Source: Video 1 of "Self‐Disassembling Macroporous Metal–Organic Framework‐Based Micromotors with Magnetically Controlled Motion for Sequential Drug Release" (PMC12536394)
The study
The authors make micromotors from the porous zeolitic framework ZIF-8 with internal iron oxide (Fe3O4) nanoparticles, steer them with magnets, load them with the drugs 5-fluorouracil and doxorubicin, and test them on Caco-2 human colon adenocarcinoma cells in culture.

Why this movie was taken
It accompanies the first figure, on the magnetic operation of the micromotors near cells. Single panel, greyscale optical microscopy on an inverted microscope; no fluorescent marker is described. The cells are Caco-2. Micromotors average about 2.8 µm each and can also occur as clusters. The matching figure gives electromagnets at 5.5 V (directional gradient) and rotating permanent magnets at 1 V, clockwise. It is not clear whether the micromotors here carry drug (the text says drug-loaded, the figure legend does not), and the medium pH is not stated. Scale bar 10 µm. Frame interval and real duration are not given; no clock is printed. Yellow text and outlines are added by the authors.

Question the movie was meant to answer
How do magnetically driven micromotors behave near Caco-2 cells, and does the appearance of the cells change or stay the same?

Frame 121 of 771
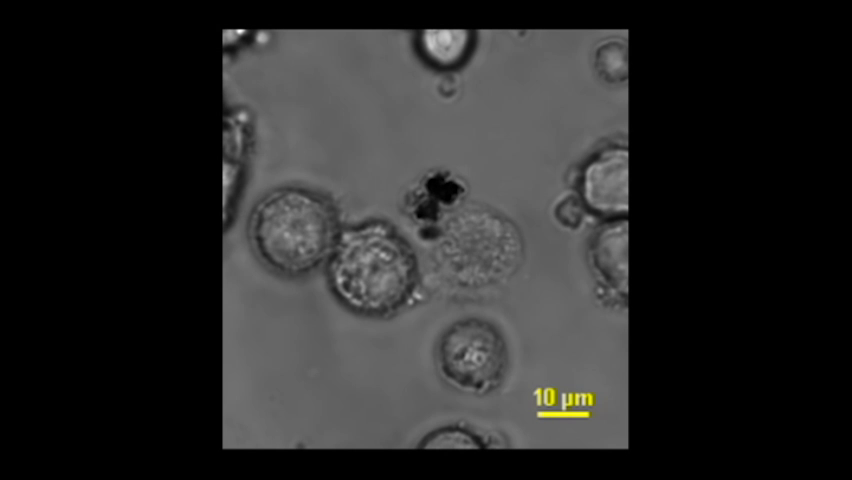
Caco-2 colon carcinoma cells share the medium here with micromotors: porous ZIF-8 particles whose internal Fe3O4 responds to magnets. A field gradient pulls such particles and a rotating field twists them, so they need no help from the cells to move. The authors' opening card claims that a micromotor kills a Caco-2 cell by "shock and friction" and gives the playback as twice real speed. The proposed cause is therefore mechanical, not drug release, and the evidence to look for is a moving motor that visibly pushes, rubs or tears a cell.

The Caco-2 cells are mostly round, about 13–17 µm across, and single or in small contacts rather than spread as an epithelial sheet, so they are probably recently detached or poorly attached. Their condition already varies. Several keep a sharp, refractile border, while one of a touching pair has a coarse interior and an uneven edge. The cell beside the motors is pale and granular with a faint outline, as expected if its membrane has leaked and its cytoplasm thinned, though flattening or a different focal depth could look similar.

The motors form an opaque, irregular cluster roughly 14 µm long, several particles' worth, at or over that pale cell's margin. Because the cell already looks this way, its state cannot be blamed on later motor movement; earlier contact is unknown.

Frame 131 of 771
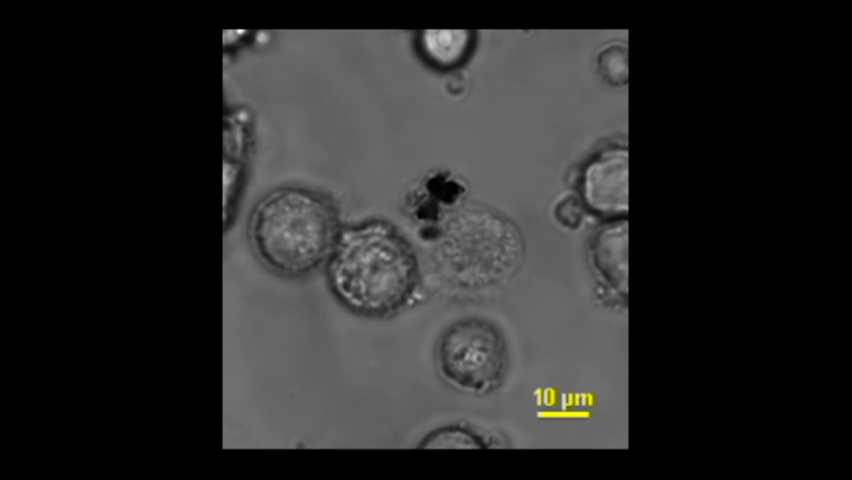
The motor cluster stays parked against the pale Caco-2 cell, neither turning nor advancing, so over this interval it shows no response to a magnetic drive. The field may be off or too weak, or the cluster may be stuck to the cell or the dish; one still interval cannot separate these.

The medium is probably moving slightly. A small vesicle-like body beneath the bright, refractile cell drifts steadily by about 1.5 µm, and a small round cell or fragment farther off shifts about 1 µm in a broadly similar direction. Weak flow would explain this better than cell crawling, with Brownian motion adding to it. The larger cells and the motors hold their places, so they have probably settled or adhered, at least weakly. The small body beside the refractile cell pair also stays put, as an attached bleb or stuck debris would.

The pale cell keeps its outline and granularity, so resting contact causes no visible further change here.

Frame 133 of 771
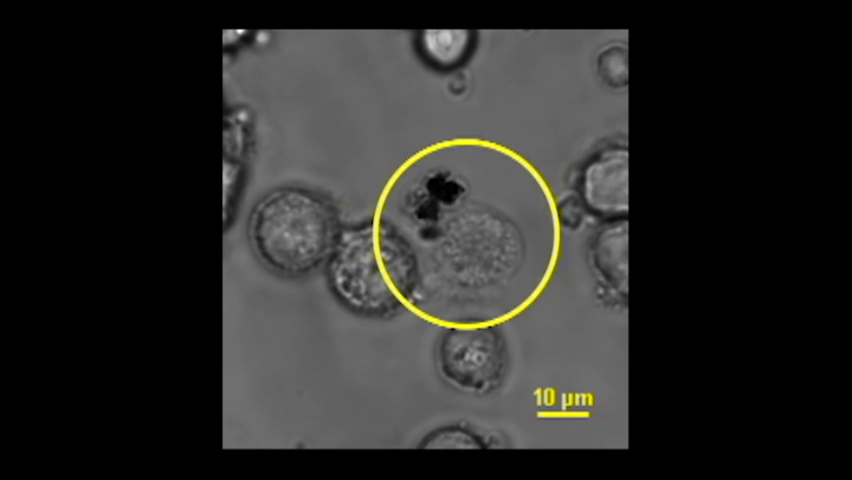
The motors and the pale Caco-2 cell remain at rest together. The opaque cluster keeps the same position, orientation and particle arrangement, so it still shows no sign of being pulled or turned by a field. The cell's granules and faint border are also unchanged, as expected over so few frames: drug-induced death would normally take far longer, and no mechanical push is being applied.

The authors now circle this motor-cell pair, marking it as the contact to follow. The useful baseline is therefore a cell that already looks pale and granular, probably compromised, before any motor movement is seen here.

Only the small vesicle-like body beneath the refractile cell shifts slightly, by about half a micrometre. That fits the weak flow or Brownian motion suggested earlier, and it shows that a loose object can move in this medium while the heavier or attached motors stay put.

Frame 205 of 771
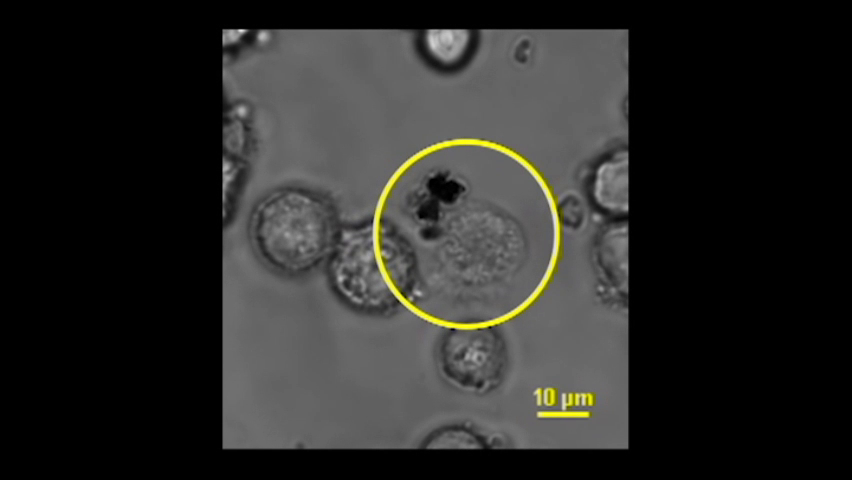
The medium carries loose bodies past the cells while the motor cluster stays fixed beside the pale Caco-2 cell. The small vesicle-like body travels about 14 µm and changes from round to bean-shaped, probably because it tumbles, while the isolated round cell drifts out of view. Both head to the same side, but their paths diverge, so my earlier single weak flow was too simple; local currents around the cells, or different depths, are likelier.

One refractile cell also slides gradually by about 2 µm, more than its touching partner, so their contact and its hold on the dish are weak. The cluster, by contrast, neither turns nor advances, which suggests that it is heavy or adhered and again gives no evidence of magnetic drive.

The pale cell slides too, by about 0.7 µm and away from the motors, turning by roughly 2°. Its granules travel with its far border, so the whole cell is moving rather than swelling. Its hold on the dish is therefore weak, and drag by the flow would explain the motion; with the motors motionless, a magnetic push is unlikely.

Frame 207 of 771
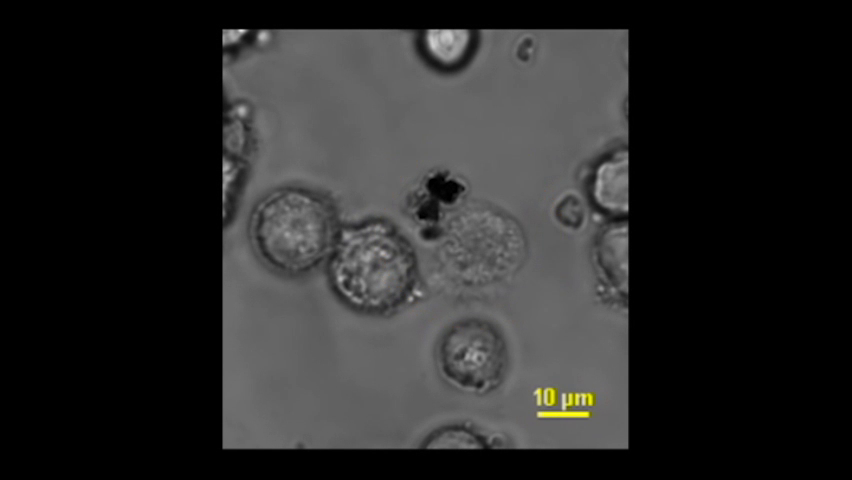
The motor cluster and the pale Caco-2 cell stay at rest. The cluster keeps its particle arrangement and angle, and the cell keeps its granules and faint far border, so there is still no sign of magnetic drive and no further effect of resting contact. The slow slide of the pale cell noted earlier does not measurably continue over these two frames, which is too short a time to say whether it has stopped.

With the authors' circle gone, the pale cell's surroundings are easier to read. A thin, faint zone extends from its granular body to its coarse-textured neighbour, where a few bright granules sit at the junction. This is probably flattened or leaked cytoplasm, so the two cells may be in contact, though out-of-focus material could look alike.

Only the loose bean-shaped body shifts, by about half a micrometre, in keeping with continued drift in the medium.

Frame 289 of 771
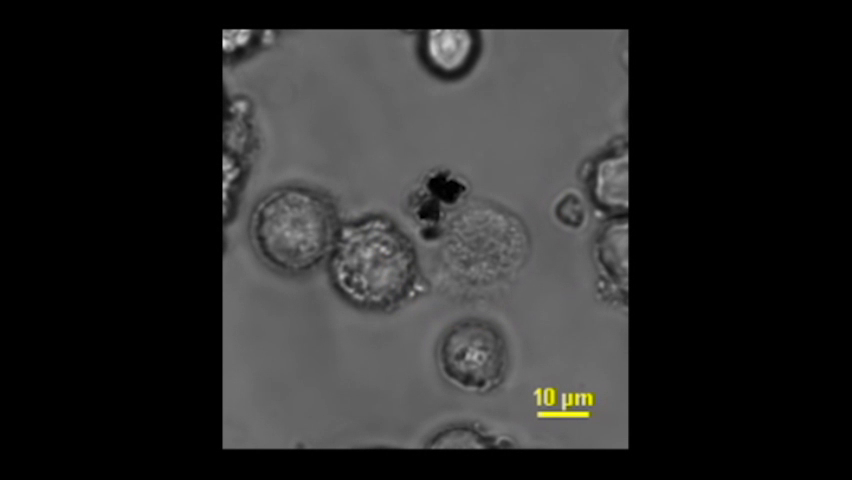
The pale Caco-2 cell keeps sliding slowly as a whole while the motors beside it stay still. Its granules and far border move together by roughly 0.8 µm, gradually rather than in a jolt, and the cell turns counterclockwise by a few degrees. Its radius and granule contrast hold, so it is neither swelling nor visibly losing more contents here. The coarse-textured neighbour drifts about 0.7 µm, partly in the same direction, so the two may be joined or carried by the same local current. The motor cluster keeps its place and angle, so no motor push drives this. A chemical effect from its resting contact cannot be excluded, but nothing in the cell's appearance changes to suggest one.

Loose objects still move: the bean-shaped body drifts out of view, while the nearby isolated refractile cell slides about 1.3 µm the opposite way, toward the motors. Those opposed paths again argue against one uniform flow, and suggest weak adhesion or local currents. The coarse-textured cell shows no obvious rounding or new blebbing.

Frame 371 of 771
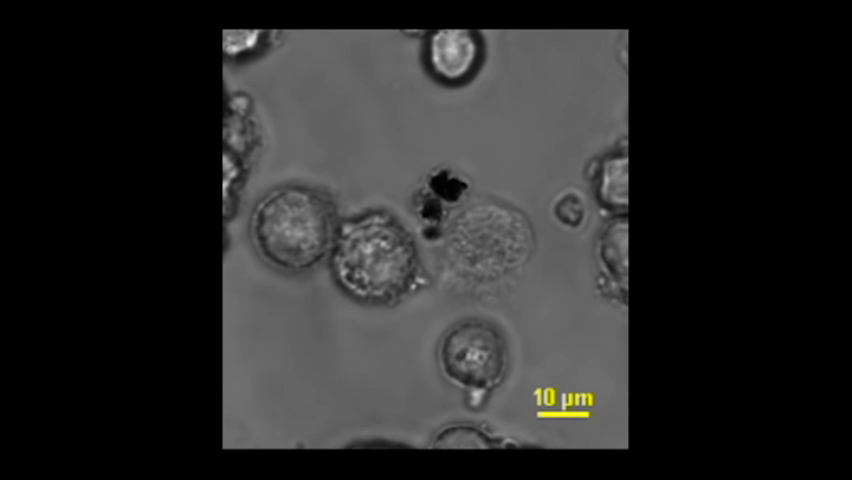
A loose vesicle or cell fragment sweeps through the medium and reaches the lower edge of the isolated Caco-2 cell, where it now looks like a fresh bleb. It is not one: the body crosses open medium as a faint ring, covering more than 1 µm per frame, then slows and bends around the cell's underside. This is much faster than the earlier vesicle's drift, so it probably rides a stronger current or one higher above the dish. Its brighter, elongated look could come from tumbling or a depth change; whether it sticks is not yet clear.

As that fragment first enters, around frame 330, the motors and the pale cell jerk together by 0.2–0.4 µm within a few frames, while the better-settled round cells hold still. A pulse of flow would explain this, and the motors neither turn nor rearrange. By the end of the interval the cluster has crept about 0.5 µm toward the pale cell's side, and the pale cell has slid a further 1.3 µm as one piece, granules and far border together. The coarse cell also shifts by roughly 1 µm, without new blebs, suggesting weak adhesion rather than motor-induced damage.

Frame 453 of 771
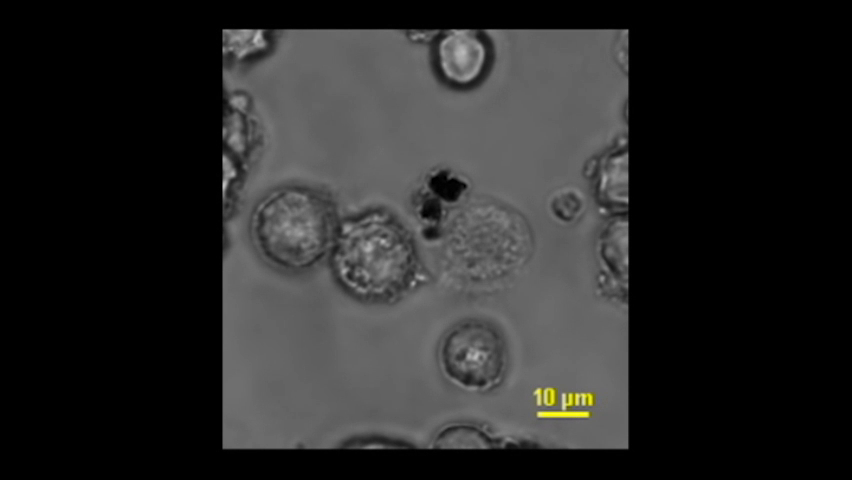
The loose vesicle or fragment does not stick to the isolated Caco-2 cell. It leaves the cell's underside and crosses open medium at roughly 1 µm per frame until it is out of view. The cell keeps a smooth, intact lower border with no scar or tail, which confirms that this was a passing encounter in a current rather than blebbing.

The motor cluster keeps its position, angle and particle arrangement, so there is still no sign of magnetic drive. The pale cell's slide has paused, and the cell drifts back by about 0.4 µm with its granules and far border together. Its granules keep the contrast they had in earlier intervals, so no further loss of contents shows in its interior; parts of its border look slightly softer, which a small focus change could also cause. Contact with motionless motors has therefore had little visible effect so far.

Weakly held bodies still move: the refractile cell above the motors slides about 1.7 µm, and the small body near the cell pair shifts about 1 µm and looks rounder, probably tumbling. That small body is therefore less firmly attached than I first thought.

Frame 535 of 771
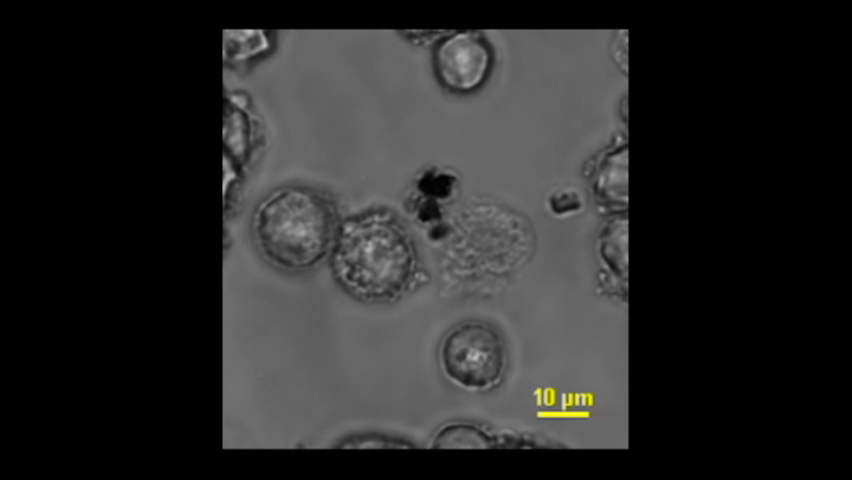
The motor cluster suddenly begins to rock, its first sign of active drive. From about frame 470 it snaps back and forth through as much as 15° within a few frames, reversing more than 20 times while pivoting near its middle particle. It also takes up a new mean angle, about 15–20° counterclockwise of its rest. At the end of the interval its top has swung about 2 µm away from the pale Caco-2 cell and its lowest particle about 1.4 µm toward that cell. Some frames catch it blurred in mid-swing.

Flow is an unlikely cause, because the settled round cells barely stir. An abrupt start and rapid reversals fit magnetic torque on the Fe3O4 of a cluster that is stuck to cell or dish. In this study's companion recordings, free clusters in the rotating field turn right round, whereas one that touches and attaches to a Caco-2 cell stops turning.

The pale cell feels the rocking. Its granules beside the cluster shift by roughly 0.05–0.1 µm for each 10° swing, and its other parts shift as if the whole cell twists slightly the same way. Contact, or fluid dragged between them, therefore passes mechanical work to the cell, which is the friction the authors propose. The cell does not tear, though its far border and granules begin to lose contrast late in the interval. The small body beside the cell pair turns into a block-like profile, which supports tumbling in the medium.

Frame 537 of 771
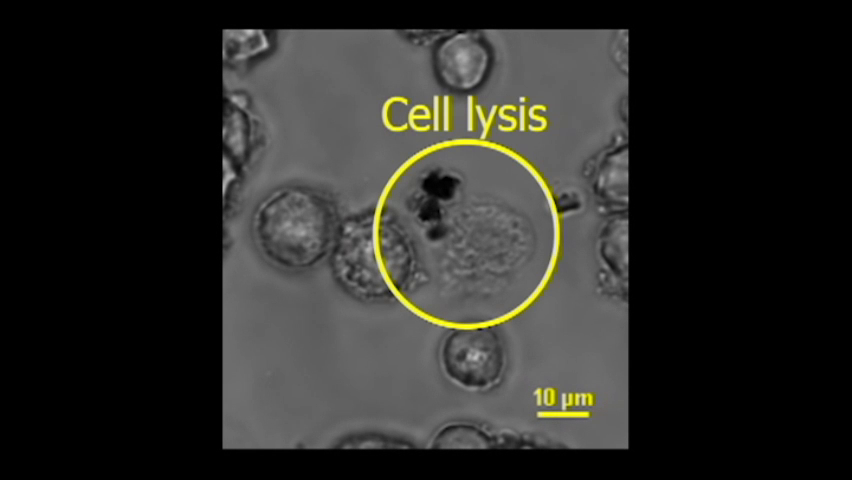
The motor cluster is caught in another swing of its rapid rocking. It turns back clockwise by roughly 7° near its middle particle, its top end moving about 0.7 µm toward the pale Caco-2 cell and its lowest particle about 0.4 µm away. The round cells nearby hold still, so a torque on the cluster itself remains likelier than flow. A magnetic particle that is stuck, or lagging behind a rotating field, can rock in this way, but the cause is not shown here.

The authors now label this pair "Cell lysis", the outcome they attribute to shock and friction. Mechanical lysis is plausible in principle: in other work, iron oxide nanoparticles bound to carcinoma cells killed many of them within minutes in a weak 4 Hz field, without appreciable heating [PMC5457194]. The pale cell's weak contrast, loose granules and faint outline fit a leaky, dying cell, but it does not burst over this interval: its border and granules stay essentially unchanged. It was already pale before the cluster moved, so rocking could at most have worsened an existing injury, and neither released drug nor earlier damage is excluded.

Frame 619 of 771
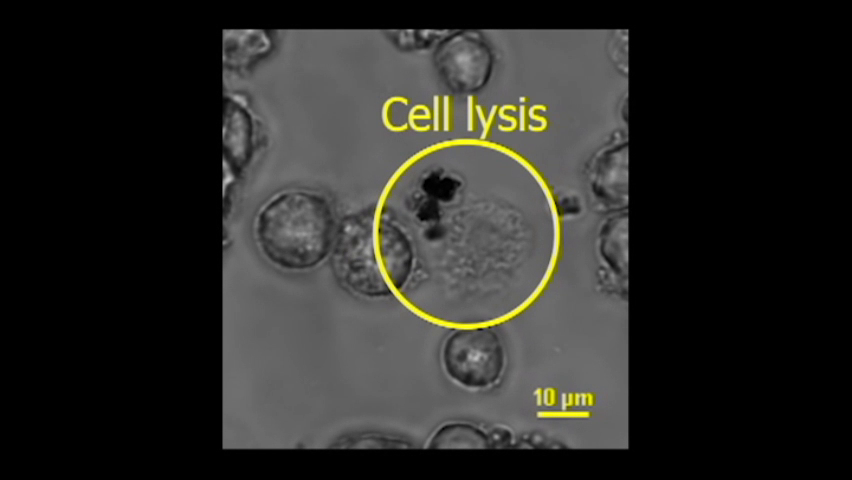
The motor cluster's rocking dies away. Swings of about 10° shrink to a few degrees by frame 575 and below about 1° by frame 600, after which its particles hold their angle and position. Either the drive was turned down or the cluster became more firmly held by the cell or dish; the field is not shown. The cluster stays turned about 12° from its original rest angle.

The pale Caco-2 cell loses contrast most clearly in this interval: its granules fade by about a further tenth, on top of the small loss late in the previous rocking, and its far border becomes hard to trace. Several cells away from the motors keep or gain contrast, so a focus change alone does not readily explain the fading. Further loss of cytoplasm through a leaky membrane, perhaps worsened by the rubbing, would fit its timing. However, the coarse-textured neighbour also looks smoother with a sharper rim, and the upper refractile cell dims, so changing focus still contributes. The cell's footprint stays about the same, and no membrane tear or jet of contents marks a moment of lysis.

The small body near the cell pair now looks dark and two-lobed, so my vesicle or bleb reading is less secure; it could be a crystal or a stray motor.

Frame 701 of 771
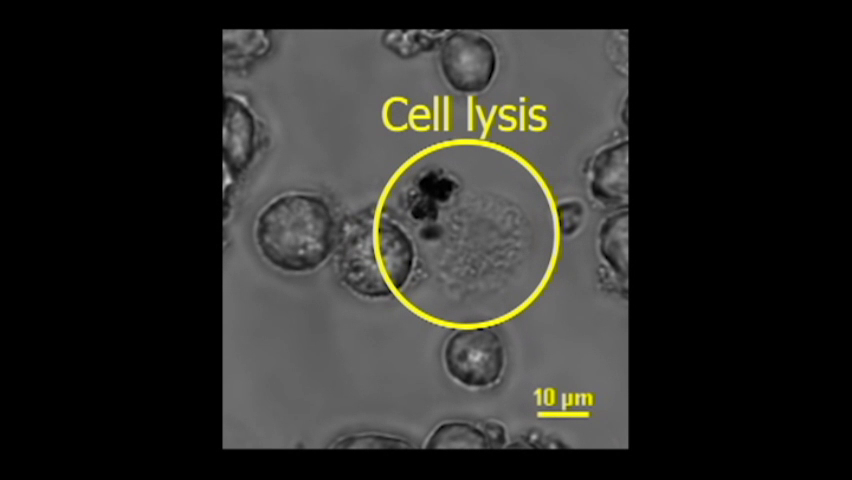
The motor cluster shifts slowly, by slightly under 1 µm, away from the pale Caco-2 cell and toward the coarse-textured one. Its particles move together with little net turning, and other loosely held bodies shift by similar amounts in different directions. Slow drift on weak contacts therefore explains this as well as a magnetic pull would, and the earlier rocking does not resume.

The pale cell does not rupture or follow the motors. Its granular footprint persists while its outline stays faint, so it looks like the flattened remnant of a leaky cell. A slight focus change, which sharpens the upper refractile cell, limits what its texture can show.

The small body near the cell pair opens from a dark two-lobed profile into a thin-rimmed, pale-centred form about 5 µm across, then becomes more cup-shaped. This weakens my crystal or stray-motor reading; it is more likely a tumbling, membrane-bounded cell fragment.

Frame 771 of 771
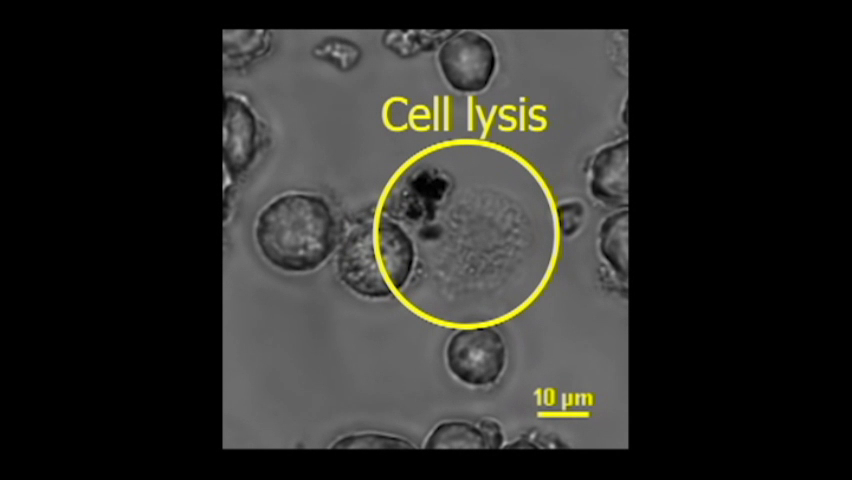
The motor cluster slowly loosens and leans away from the pale Caco-2 cell. Its upper particles move about 1.4 µm toward the coarse neighbour while the lowest one barely moves, and a gap opens between the two middle lobes. The cluster is therefore not behaving as one rigid, driven body. Particles held by weak contacts, perhaps with the lowest one stuck, could shift like this under slow drift or a faint field gradient, but there is no sustained spinning. A tilt could also reveal the gap, and nothing here requires ZIF-8 to be dissolving.

The pale cell keeps its broad granular footprint, with slightly softer granules and no tear or collapse. It still looks like a leaky remnant, so the movie ends with lysis as a condition rather than a witnessed burst, and no proof that the motors caused it. The surrounding round cells keep their borders.

A granular, irregular body about 9 µm long appears in the medium late in the interval, probably cell debris carried in by the current. It is not near the motors.

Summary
Caco-2 cells, mostly rounded and weakly held, share moving medium with a cluster of ZIF-8 micromotors. The motors' Fe3O4 should let magnets pull or turn them, while a cell's intact membrane keeps its contents concentrated. The authors' opening card says that a micromotor kills a cell by "shock and friction", shown at twice real speed. One cell touching the cluster is already pale, granular and faintly bordered at frame 121, as if that barrier had failed.

From frames 121 to 453 the cluster barely moves, although loose fragments drift past. The pale cell slides almost 3 µm as a whole and turns several degrees by frame 371, then pauses; it does not swell. At about frame 470 the cluster abruptly starts to rock, reversing dozens of times in swings of up to 15°, then dies down by about frame 600. The pale cell twists slightly in step. Its granules and far border lose contrast mainly from about frame 520 to 620. The "Cell lysis" label appears at frame 537 without a visible burst. By frame 771 the cluster has loosened and leaned toward the coarse neighbour, and the pale cell remains as a granular footprint, probably a leaky remnant. The frame rate is not given, so durations are unknown.

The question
The movie answers this partly. The motors stay beside one cell as a cluster: parked, then rocking rapidly in place (about frames 470–600), then still, then drifting and loosening. They show no sustained spinning or directed travel, unlike free clusters in the companion recordings. The field is not shown, so the rocking is only probably magnetic.

The touched cell does change. Its granule contrast holds steady until well into the rocking, then falls by about a fifth and stays low, while several other cells keep or gain contrast. That timing, and the cell's small movements in step with the cluster, support mechanical stress as a contributor to lysis. They do not prove it: the cell was abnormal from the first frame, no rupture is seen, focus changes over the same frames, the coarse neighbour also loses some contrast, and this movie has no motor-free or field-off control. In a companion recording, a driven cluster attaches to a Caco-2 cell that keeps its border to the end, so contact alone need not lyse a cell quickly.

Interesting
1. The pale cell fades mainly during and just after the strongest rocking, not during the long resting contact before it. Rubbing may have widened an existing leak. Confidence is low to moderate, because focus also changes. Propidium iodide and a cytoplasmic dye, with the field switched on and off beside intact and already leaky cells, would separate these causes.

2. The cluster rocks instead of spinning, and the pale cell's granules shift roughly 0.05–0.1 µm per 10° swing beside it. The cluster is probably stuck to the membrane or dish, so torque is passed on rather than turned into rotation. Confidence is high that something restrains it and moderate that the link is direct contact rather than dragged fluid. Recording the field alongside the movie, labelling the membrane, and comparing bare with cell-coated dishes would test this.

3. Membrane-bounded fragments or vesicles travel freely, and one passes a cell's underside without sticking (frames 361–381). They may come from dying cells and could carry contents to others. Confidence is moderate that they are cell-derived. Annexin V and membrane dyes, with motor-free cultures, would test their origin and whether motors increase them.

